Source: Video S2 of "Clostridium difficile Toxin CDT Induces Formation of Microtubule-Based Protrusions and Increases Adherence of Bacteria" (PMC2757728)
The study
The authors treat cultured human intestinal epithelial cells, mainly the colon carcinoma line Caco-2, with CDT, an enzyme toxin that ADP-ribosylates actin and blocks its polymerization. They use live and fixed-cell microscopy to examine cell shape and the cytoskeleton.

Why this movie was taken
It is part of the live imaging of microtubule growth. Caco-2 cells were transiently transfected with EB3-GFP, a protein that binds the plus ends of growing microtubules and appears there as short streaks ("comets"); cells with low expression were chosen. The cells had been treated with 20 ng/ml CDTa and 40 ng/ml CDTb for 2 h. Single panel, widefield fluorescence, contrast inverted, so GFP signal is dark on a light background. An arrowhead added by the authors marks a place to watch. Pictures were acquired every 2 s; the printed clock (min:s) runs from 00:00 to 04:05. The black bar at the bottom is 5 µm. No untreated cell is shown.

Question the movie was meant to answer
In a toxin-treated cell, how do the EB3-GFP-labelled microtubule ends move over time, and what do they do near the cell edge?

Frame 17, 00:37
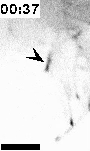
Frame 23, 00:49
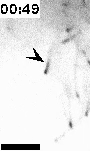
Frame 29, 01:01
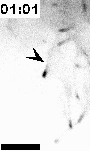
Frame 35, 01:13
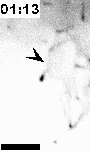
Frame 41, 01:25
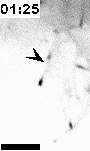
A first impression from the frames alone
Growing ends gather and nearly stall at the cell edge, then move out faster after merging into one dense EB3 spot. Frames: the front creeps only about 0.02 µm/s between about 00:39 and 01:01 while trailing ends close up into one compact, very dense EB3 spot. After that it crosses the haze edge and averages about 0.05 µm/s, reaching about 0.08 µm/s by 01:37. Established: polymerising ends can share a compressive load, so several ends can push against a force that stalls one. Inference: breakthrough may need a threshold number of ends at one site, which could explain why protrusions form only at some places on a toxin-weakened cortex. A cortex yielding at that moment, whatever the number of ends, would look the same. The number of ends (about three) is inferred from comet tracks.

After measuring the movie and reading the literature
Growing microtubule tips pause, gather, then move on
In one toxin-treated gut cell, a growing microtubule bundle pauses for about 5 seconds at the cell edge while later tips close up, then moves on, but it pauses and restarts again 3 µm outside the cell, so gathering at the edge is not shown to be what lets it break through.

What cannot be tested comes first: there is one protrusion in one treated cell, no membrane or tubulin label, and no untreated movie. Cause is therefore open.

The toxin blocks actin assembly, and microtubules then push thin protrusions out of Caco-2 cells. The question was whether growing ends must gather at the edge before they break through.

The pause and gathering are real. The front slows to 0.029±0.002 µm/s between 00:39 and 01:01, is still for about 4-6 s near 00:45, then averages 0.053±0.001. A path-free measurement agrees. Meanwhile the elongated signal closes into one spot and tip EB3 doubles. Haze and background are stable.

The threshold reading is not supported. The one crossing (1 of 1) does show compaction and restart together at 00:53. But the front had already reached, perhaps slightly passed, the on-track haze edge before that; against the cell-side haze the two coincide. The later acceleration comes about 25 s after the merge without more EB3. Brightness is not an end count: bundle EB3 fades by a third and recovers, and the tip gains about 2.5 times what the region behind it loses; EB signal is known to follow assembly rate. A bright spot at the lower corner barely moves for over 90 s, though it may not be equivalent.

A second pause occurs about 3 µm outside the cell (01:51-01:57). In 2 of 2 clear pauses tip EB3 fades, growth restarts and EB3 recovers. I first favoured a relay in which followers rescue the stalled tip. The ordering test gave 1 of 2: in the second pause the front leaves by 02:01 with EB3 minimal and the nearest follower peak still about 1.6 µm behind. The front also runs at 0.07 µm/s over frames 103-110 with no detected follower within 6 µm. Speed and EB3 are only weakly related overall (p=0.07).

What remains is simpler. Three followers on the track move at 0.09-0.15 µm/s, the front mostly at 0.04-0.07, inside and outside the edge. A slow front with faster followers must compact. A resistance that continues outside the cell would explain this, but load is inferred, not measured.

The paper shows part of it: Fig. 4B follows what appears to be this cell and marks a second comet joining the first; its 20 s steps hide the pauses. Force addition in bundles and catching up under shared load are known in vitro; septins offer another reason for protrusion sites. This is a modest lead.

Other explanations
(a) Threshold number of ends needed for breakthrough at the edge (the reader's idea), about 10%. For: in 1 of 1 edge crossings compaction and restart coincide (00:53); bundles can add force (PMC5079405). Against: the front had reached or slightly passed the on-track edge before merging; a similar pause occurs outside, and there the front restarts at minimal EB3 before the follower peak arrives; EB3 is not an end count. A bright spot at the lower corner (1900-3500 units, 00:35 to about 02:15) moves under 0.3 µm, but may not be an equivalent edge contact.

(b) Relay: followers replace or reinforce stalled ends and so cause the restart, about 15%. For: pause 1 timing; in pause 2 a separate comet does join by 02:07-02:11. Against: pause 2 restart comes before the follower peak arrives; the front runs at 0.070 µm/s over frames 103-110 with the nearest detected follower more than 6 µm behind.

(c) Local cortex or membrane yielding at about 00:49, whatever the number of ends, about 10%. For: later speed rise without EB3 rise. Against: does not explain pause 2. No membrane or actin label.

(d) Spontaneous pauses and rescues without load, about 7%. For: few events, weak correlation. Against: front slower than followers on the same track.

(e) Optical or display artefact, about 3%: saturation of 2-6 pixels, focus. Position is independent of brightness; haze stable.

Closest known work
Nearest: PMC2757728 (source; passages and figures opened): appears to be the same cell, comets share a track and the second joins the first. Left as new: the short pause at the edge, the fade and recovery of tip EB3, and the second pause outside.
PMC5079405 (review, passages opened): growing ends push; bundling adds force, citing Laan et al. 2008. In vitro. Laan 2008 (PMC2449340) was tried and is not in the open collection.
PMC10752587 (passages opened): mechanically coupled growing microtubules let a lagging end catch up; under tension, in vitro.
PMC6398475 (passages opened): EB tip signal correlates with assembly rate; in vitro.
PMC7090928 (passages opened): growing ends with EB and a membrane partner extend membrane tubes and bear load; tip attachment, in vitro.
PMC5652735 (passages opened): septins at the base of microtubule protrusions, including after CDT; another possible reason for protrusion sites.
PMC11209539 (passages opened): its list names Noelke 2016 on septins guiding CDT protrusions, which I could not open.
PMC5802839 (abstract opening only): force-number theory for bundles.

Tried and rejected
Relay as the leading explanation: lowered from 60% to 15% after the restart-order test, which fits 1 of 2 pauses. A third pause at frames 118-119: rejected, path end. Speed against tip EB3 with lags and circular shift: weak, p=0.07. Automatic following of the first trailing comet stuck behind the visible track after about frame 50; replaced by gated fits. Automatic follower peaks behind the front can fall on residual shaft signal and miss faint comets, so follower distances are approximate. Gain-4 view removed faint signal; contrast-stretched means used instead. Protrusion present before arrival: on-track signal beyond 5.1 µm in frames 1-10 is 4-6 grey levels against 3.1 far out; glow or a faint structure, not decided without a membrane label.

